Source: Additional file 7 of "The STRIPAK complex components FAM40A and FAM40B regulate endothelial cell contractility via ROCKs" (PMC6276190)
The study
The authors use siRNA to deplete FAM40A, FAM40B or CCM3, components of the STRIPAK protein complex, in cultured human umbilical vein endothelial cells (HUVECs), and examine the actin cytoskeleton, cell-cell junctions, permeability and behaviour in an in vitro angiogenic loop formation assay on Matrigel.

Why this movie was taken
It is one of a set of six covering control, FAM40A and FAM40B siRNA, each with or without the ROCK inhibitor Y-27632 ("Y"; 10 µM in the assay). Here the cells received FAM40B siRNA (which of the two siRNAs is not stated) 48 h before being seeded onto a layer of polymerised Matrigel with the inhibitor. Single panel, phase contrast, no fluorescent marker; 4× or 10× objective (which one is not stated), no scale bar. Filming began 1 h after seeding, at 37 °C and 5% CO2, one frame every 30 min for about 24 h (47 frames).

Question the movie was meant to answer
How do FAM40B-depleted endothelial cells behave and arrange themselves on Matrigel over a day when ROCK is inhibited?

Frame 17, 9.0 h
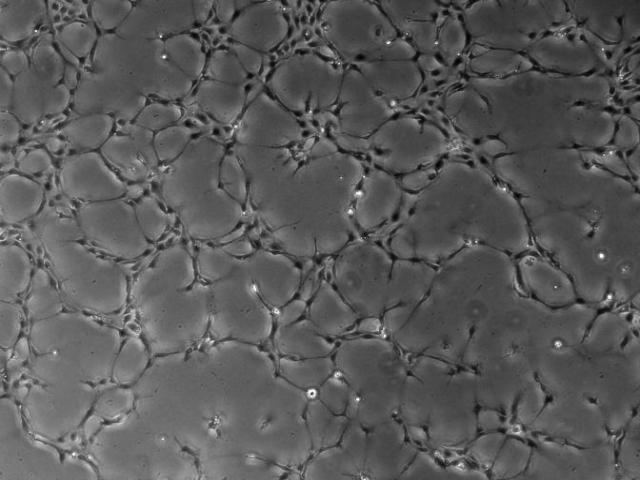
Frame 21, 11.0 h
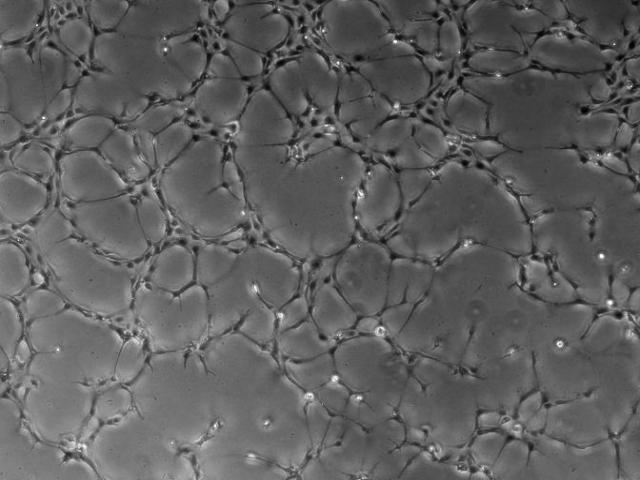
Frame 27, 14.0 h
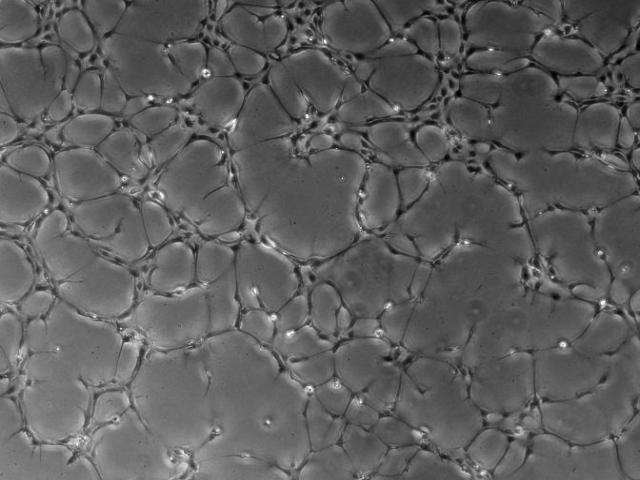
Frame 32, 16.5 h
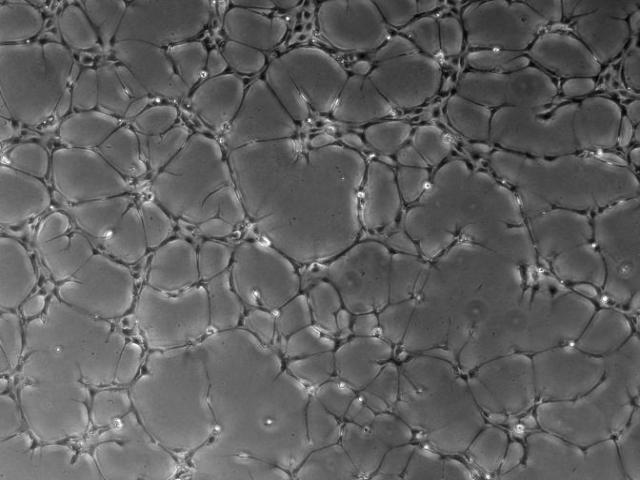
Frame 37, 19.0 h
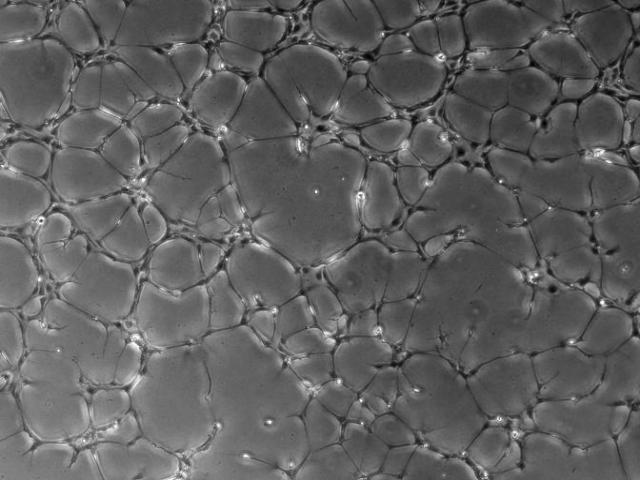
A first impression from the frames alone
A broken cord is replaced along nearly the same line hours later, suggesting path memory in the gel. Seen: the cord is intact at 8.5 h and parts by 9 h. A faint line still marks its course at about 9-10 h. A thin strand returns at nearly the same lateral position by about 12-14 h and remains to 24 h, although the attachments above and below have been rearranged. Notes 6 and 8 report the break and the later strand separately and do not link them. The re-formed chain in the large lower-left opening and the rejoined upper-right cord also return near their earlier courses. Known: endothelial traction can align basement-membrane gel. Inference: the first cord leaves aligned or densified matrix, or a retraction fibre, that guides its successor, so the gel could store network layout even when strands fail.

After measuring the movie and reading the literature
Broken vessel-like cords can regrow along leftover trails
When a chain of blood-vessel cells on a gel comes apart, a faint line can stay behind for hours, and although most gaps never refill, cells return to that old line more often than to untouched gel nearby.

Endothelial cells on Matrigel draw themselves into cords, and some cords fail. Does a failed cord come back on its own track because the gel remembers it? The return is real; the memory in the gel is untested, because nothing here labels the matrix or membrane, and the trail was never cut or removed.

The field is steady to under a pixel with no repeated frames. The left-centre cord parts between 8.5 and 9 h. A pale band, twice the cord's width and edged with granules, holds its place. A process creeps down it, withdraws by about 13 h, and a strand then returns and stays to 24 h within one or two pixels of the old line for most frames, although its attachments shifted.

Two more cases were found. At right, a bent strand empties for about 2.5 h, leaving a forked trail; cells enter from both ends and reproduce the bend to a median of one pixel. At upper right a gap closes along its trail, though the strand later drifts five pixels. These three were chosen because they rejoined. The finder's lower-left example is mostly a first-time strand.

Counted across the field, return is the exception: about 29 of 154 vacated segments in this movie and 285 of 1,133 in all six mostly refilled. It is still above chance: here 24% of old-path pixels against 4% of unvisited ground equally far from cells, and above one in 6 of 6 movies (2.5- to 7.1-fold). A looser test was null in the untreated control and siFAM40B movies, and the control's refill is spread sideways rather than sharply on the line. This is not special to FAM40B loss, and with one movie per condition no inhibitor effect can be claimed.

Refill was commoner where a trail was visible (about 224 of 747) than where almost none was (about 10 of 93), but control+Y exceeded chance even without one, and the comparison was not matched for geometry. It also fits a thin living process that never left. I put 60% on a left-behind trail guiding some regrowth and 25% on the gel as the store. Attachment geometry was argued against by the bend but not tested by randomised paths.

The source text and Fig 7 do not report this; they show gel deformation and probable retraction fibres. Nearest known is matrix condensation beneath endothelial networks; membranous tracks and footprints guide other cells, while corneal sleeves were not reused. What is left as new is the break, visible trail and partial refill in this assay. Decisive test: cut a cord with labelled laminin and membrane, remove the remnant, and see whether the successor follows.

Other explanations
1) A thin living process never left and thickens again. For: the line in A is almost continuous and trail-bearing segments refill best. Against: A's band is wider (7-8 px) and paler than its cord (3-4 px); in B both ends withdraw and return separately. Phase contrast cannot exclude it. About 25%.
2) Attachment geometry alone dictates the line. For: possible in C (nearly straight). Against: B's bend, A's moved attachments. The randomised-node test was not run. About 8% as sole cause.
3) The same cell re-extends in the same direction. Likely for short tip segments; B refilled from two ends. About 5% as sole cause.
4) Drift, duplicate frames or threshold flicker. Excluded or unlikely; the excess survives -12/-15 thresholds, gaps of 3-5 frames and 6-8 px clearances, though not the 4 px test in two movies. About 2%.
5) Special to FAM40B loss or ROCK inhibition: rejected as a requirement, since the excess is present in the control movie at >=6 px clearance.

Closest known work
Nearest opened: PMC6327038 (passages): endothelial cells on Matrigel condense matrix in a pattern that parallels the network; on synthetic fibres reorganisation stays after cell lysis and contact guidance is proposed. Left as new: a cord that breaks, leaves a visible line and is refilled on it, with an above-chance rate. Also differs: Y-27632 blocked reorganisation and networks on its synthetic fibres, which speaks against a force-made gel trail here, in a Y movie.
PMC10431708 (opened): fibroblasts leave branched membranous tracks from retraction fibres that guide cancer cells, 'spatial memory'. Same: branched persistent guide. Differs: single cells of other types, tracks identified by imaging.
PMC8257581 (opened): MDCK cells leave footprints that determine their path. Differs: micropatterned epithelial cells.
PMC6863948 (opened): in cornea, empty basement-membrane sleeves were NOT reused after 30 days; it cites reuse after short tumour treatment. Differs: in vivo, weeks.
PMC6834294 (opened): Matrigel patterning and contractility; no trail passage returned.
PMC8956187 (abstract only): single cells make self-reinforcing guidance cues in fibres.

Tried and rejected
Drift and repeated frames. One-cord coincidence: two further cases and a whole-field count. The 4 px clearance test was null in two untreated movies; I think it also admits sideways sliding, but that reason is inferred and the null is reported. A check returned no output; redone in checks. Treatment effect: not claimed. Lower-left example: not counted. Not run: randomised paths between the real nodes, blind sampling of events, distance-matched trail versus no-trail comparison. Not possible in these data: matrix or membrane label, cutting or removing the trail. Title/abstract searches for cord break-and-regrow along a trail found none.

